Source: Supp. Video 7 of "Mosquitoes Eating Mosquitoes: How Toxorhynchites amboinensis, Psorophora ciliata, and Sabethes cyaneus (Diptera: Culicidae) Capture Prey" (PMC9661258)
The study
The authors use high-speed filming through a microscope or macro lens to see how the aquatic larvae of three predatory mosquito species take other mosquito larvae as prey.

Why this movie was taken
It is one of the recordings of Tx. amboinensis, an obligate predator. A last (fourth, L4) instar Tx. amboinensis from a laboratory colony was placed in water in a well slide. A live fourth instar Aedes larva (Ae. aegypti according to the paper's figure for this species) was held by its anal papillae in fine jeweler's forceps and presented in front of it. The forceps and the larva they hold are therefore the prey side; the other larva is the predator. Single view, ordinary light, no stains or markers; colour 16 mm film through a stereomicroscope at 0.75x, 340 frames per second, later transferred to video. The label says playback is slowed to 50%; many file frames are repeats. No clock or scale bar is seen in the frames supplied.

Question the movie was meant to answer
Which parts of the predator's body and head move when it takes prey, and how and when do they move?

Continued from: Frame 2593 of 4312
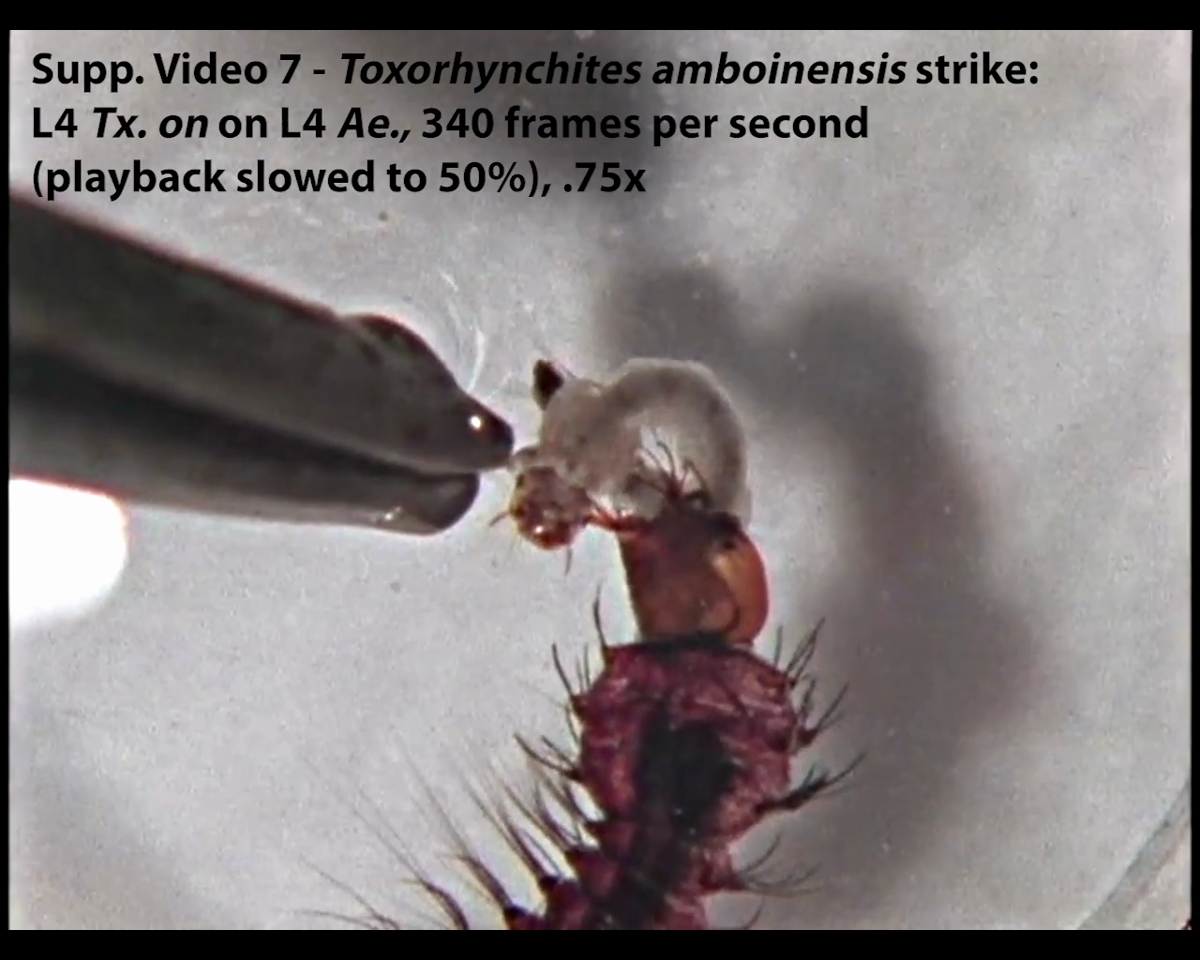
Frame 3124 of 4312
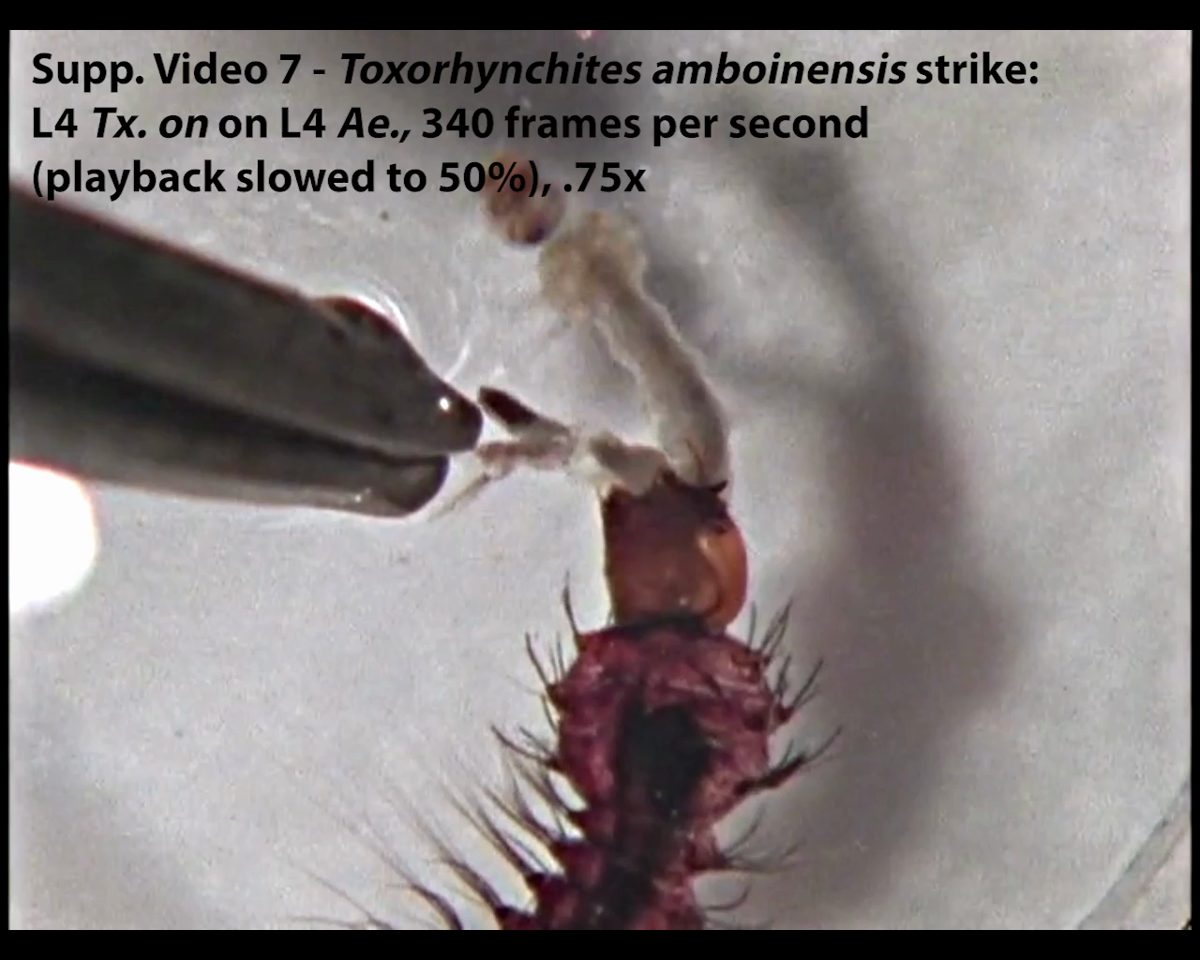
The predator changes the way it holds: the presumed palatal brushes, spread until now, fold. The central filaments inside the prey's arch disappear as a dark curved rod forms in their place, the outer filaments beside the prey's head vanish in nearly a single step, and the rod then swings down to lie as a dark hook across the front of the head, with only a few fine filaments beside it. In another recording of this species from the same study (Supplementary Video 8), a brush opens from just such a dark pointed rod, so the hook is more likely a closed brush than a mandible tip, though a mandible is not excluded. Muscle retraction or falling hemolymph pressure could fold the brushes, but the rear abdomen is out of view. The neck stays seated throughout, so the brushes close without a neck stroke. The hold probably now rests mainly on the mandibles, which are not separately visible.

The Aedes larva is still alive, most likely: its head creeps up along the tether to overlap the siphon, then its front body rapidly uncurls, flinging head and thorax away from the predator. The predator's head makes no matching stroke, so the prey's own muscles are the likely cause, yet the grip survives. The grip is on the abdomen, with a narrow, taut tail section running to the forceps. Swallowing is not evident.

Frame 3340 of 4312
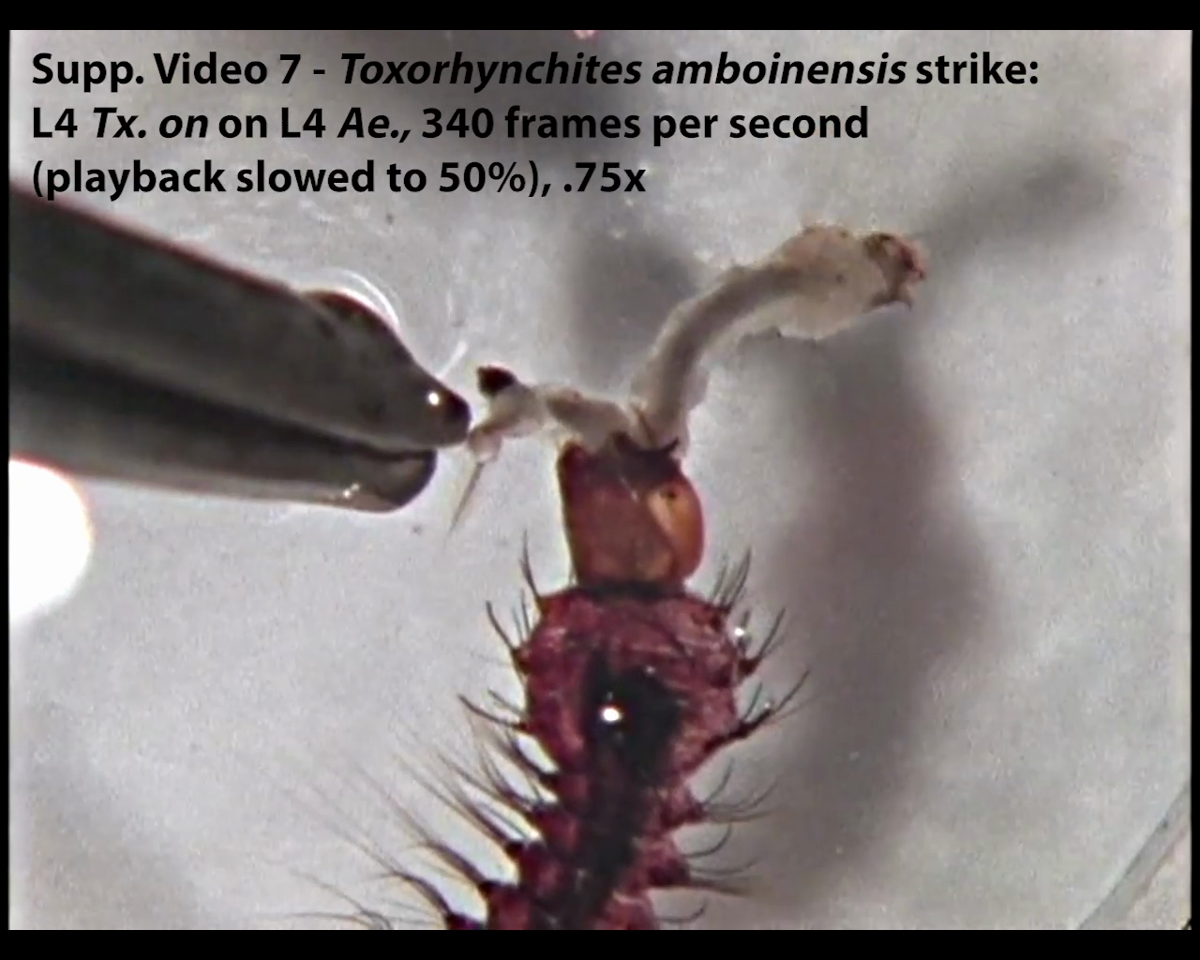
The captured Aedes larva completes a whole-body thrash: its free head, thorax and front abdomen sweep past the straight position and bend to the opposite side, away from the forceps. The swing is fast at first, then slows steadily and nearly stops. Momentum or elastic recoil may contribute, but the smooth, deepening bend favours continued contraction of longitudinal muscles along the other flank, probably the same side-to-side bending used in swimming.

The predator absorbs this without a counter-strike. Its head stays seated on the thorax, the dark hooked structure, probably a folded brush, stays at the front of the head, and the presumed brush filaments do not spread again. The hold is therefore probably borne mainly by the mandibles, although they cannot be made out separately.

Predator head, thorax and front abdomen shift gradually toward the forceps by about two-fifths of a head length, several times farther than the forceps move, so the tethered tail section shortens and its siphon stands more upright. Recoil of the stretched tail, reaction to the thrash or an active advance by the predator could explain this. Swallowing is still not evident.

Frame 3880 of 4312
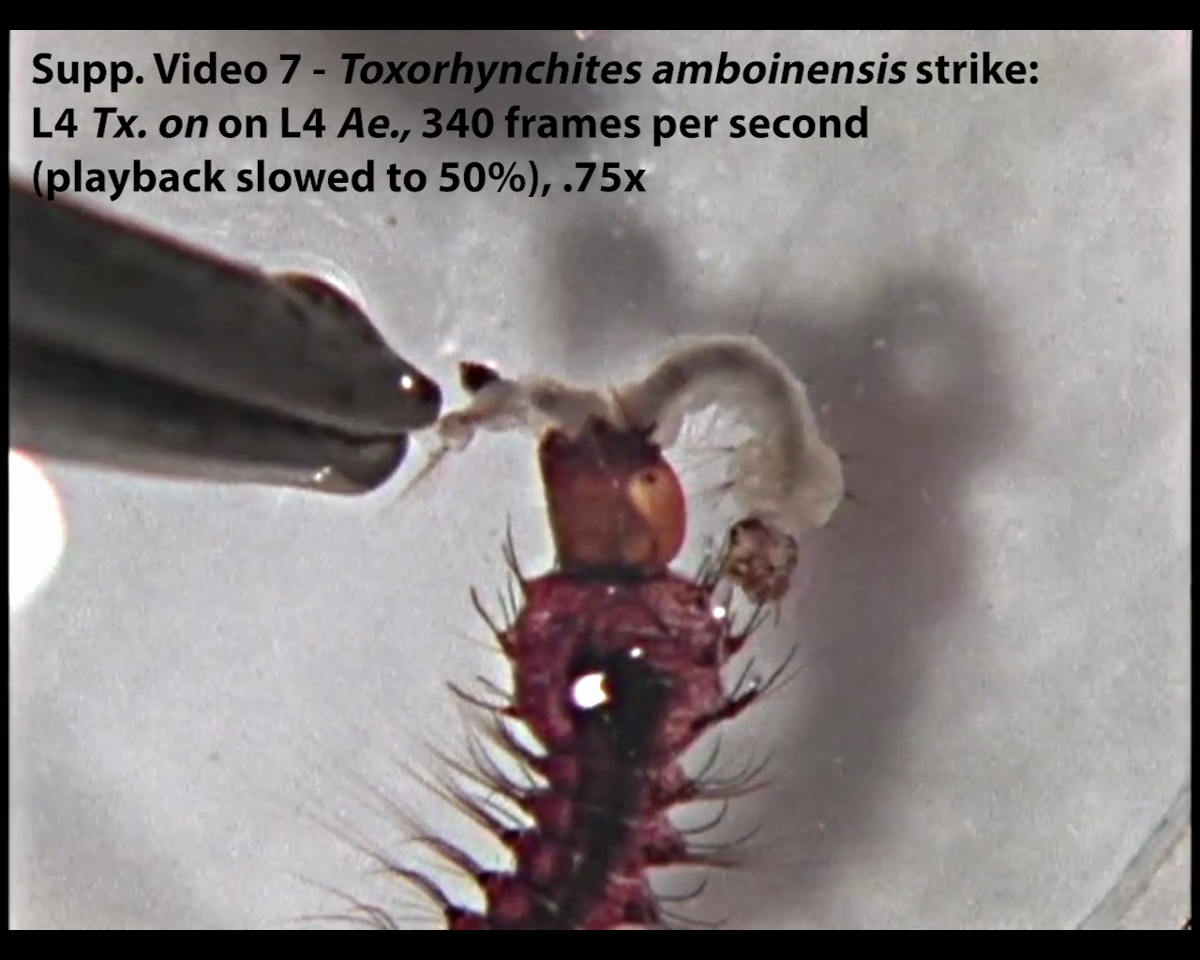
The Aedes larva keeps fighting the hold, curling its free front body into a hook that brings its head back beside the predator's thorax. After the near-pause in the last note, the bend deepens slowly, then speeds up before slowing again. Momentum from the earlier swing cannot easily explain that renewed acceleration, so active shortening of muscles along the concave flank is more likely. The head also turns to show a broad face, so the trunk probably twists as it bends.

The head ends up overlapping the predator's lateral setae, though contact is uncertain in this single view. The curl may be an escape attempt or may bring the prey's mouthparts toward its attacker; no biting is visible.

The predator gives no visible counter-strike: its neck stays retracted and its brushes do not clearly reopen. Forceps, prey tail and predator creep together toward the forceps side, the tail straightening slightly, so the grip still carries the pull. The prey's abdomen has not been drawn in, so swallowing is not evident.

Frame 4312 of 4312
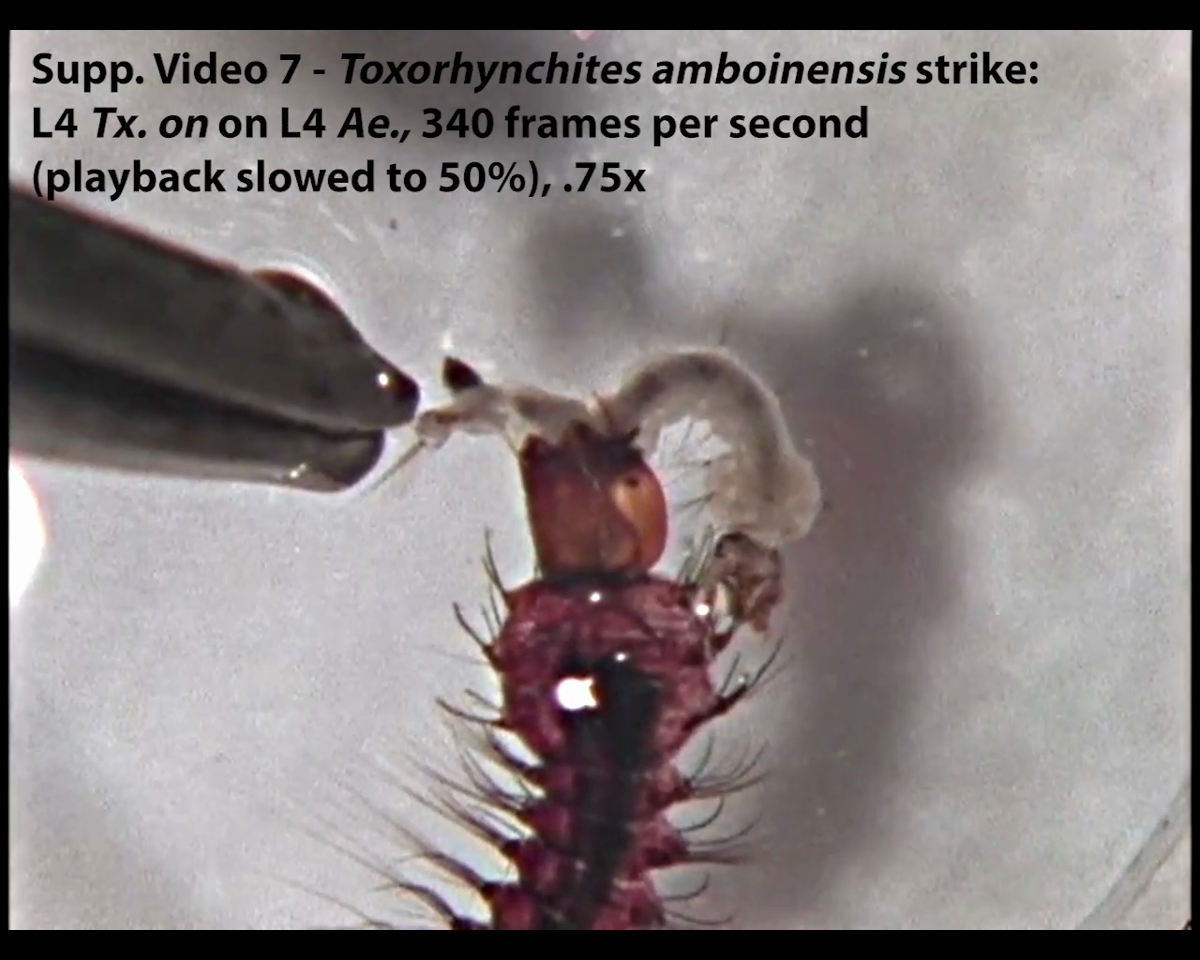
The Aedes larva finishes its curl against the predator and then begins to ease off. Its head first swings in quickly and tailward, overlapping the predator's front thoracic setae and shoulder, then almost stops, and finally moves slowly outward while turning to show another face. Sustained contraction of its flank muscles, then partial relaxation with some trunk twisting, would explain this. Recoil from the thorax or stiff setae is possible, but contact cannot be confirmed in one view, and no biting is visible.

The predator shows no startle, counter-strike or release: its head stays seated, the neck membrane hidden and the brushes not clearly spread again. Both animals drift with the forceps at nearly the same pace, so the grip still holds, probably through the mandibles.

The movie ends with the prey moving and its trunk not drawn inward. It therefore documents neck-driven capture and prolonged restraint, but leaves ingestion, and whether abdominal contraction drives the strike, unresolved.

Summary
The *Toxorhynchites* larva captures prey by thrusting its head out on an extensible neck, then reeling it back. Times are file frames; repeated frames prevent reliable conversion to seconds. At frame 1 it lies bent around the tethered *Aedes*, within striking range. The strike comes between about 9 and 49: as the abdomen bent more tightly, the head shot forward on a nearly transparent gap, probably neck membrane filled with hemolymph. Dark filaments, probably the lateral palatal brushes, fanned over the prey by 49, and the neck retracted with the catch by 81 to 89. The abdomen then swung away, its tail end leaving view by about 430. The brushes stayed spread to about 2750 and folded by about 2833, leaving a hold probably borne by the mandibles. The *Aedes* most likely remained alive: its head swung by 1810, its front body uncurled by 3124, thrashed to the opposite side by 3340, and curled back against the predator's thorax by 4312. The grip survived both this and the forceps' pull. Swallowing was never evident.

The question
Partly answered. The head, neck, presumed brushes and abdomen all move during capture. Between 9 and 25 the head swings and extends as the abdomen bends, and a presumed brush starts to open before contact. By 49 the brushes are fanned over the prey with the neck still out. The neck starts to shorten between 49 and 65, with the abdomen still tightly bent; the abdomen begins to unbend only about as the head reseats, at 81 to 89. From then to 4312 the head stays seated, with no second strike. The movie does not resolve whether abdominal contraction precedes head extension, when the mandibles open and close, or whether hemolymph pressure drives any of this, because the first step is too fast, pressure is invisible, the mandibles are mostly hidden and the rear abdomen later leaves view.

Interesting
1. The presumed brushes stay spread long after the neck retracts, some touching nothing, then fold between about 2750 and 2833 with no neck movement. Neck and brushes may therefore be controlled separately, or brush stiffness may hold them open until muscles close them. The timing is fairly sure, the cause unsure. Hemolymph pressure recording, or filming brushes while the abdomen is gently compressed, could test this.

2. The prey's front body bends strongly to both sides up to the end, while the section behind the grip shows mainly passive stretching. The bite evidently does not quickly paralyse the front, but might damage the nerve cord locally. The first part is likely, the second a guess, as the tail is tethered. Touch responses and nerve cord histology in rescued, untethered prey could test it.

3. The predator does not strike when the prey's head overlaps its thoracic setae (3880 to 4312). Holding may suppress the strike reflex, though contact is unproven. Touching these setae in empty-mouthed and holding larvae, filmed from two angles, would test it.

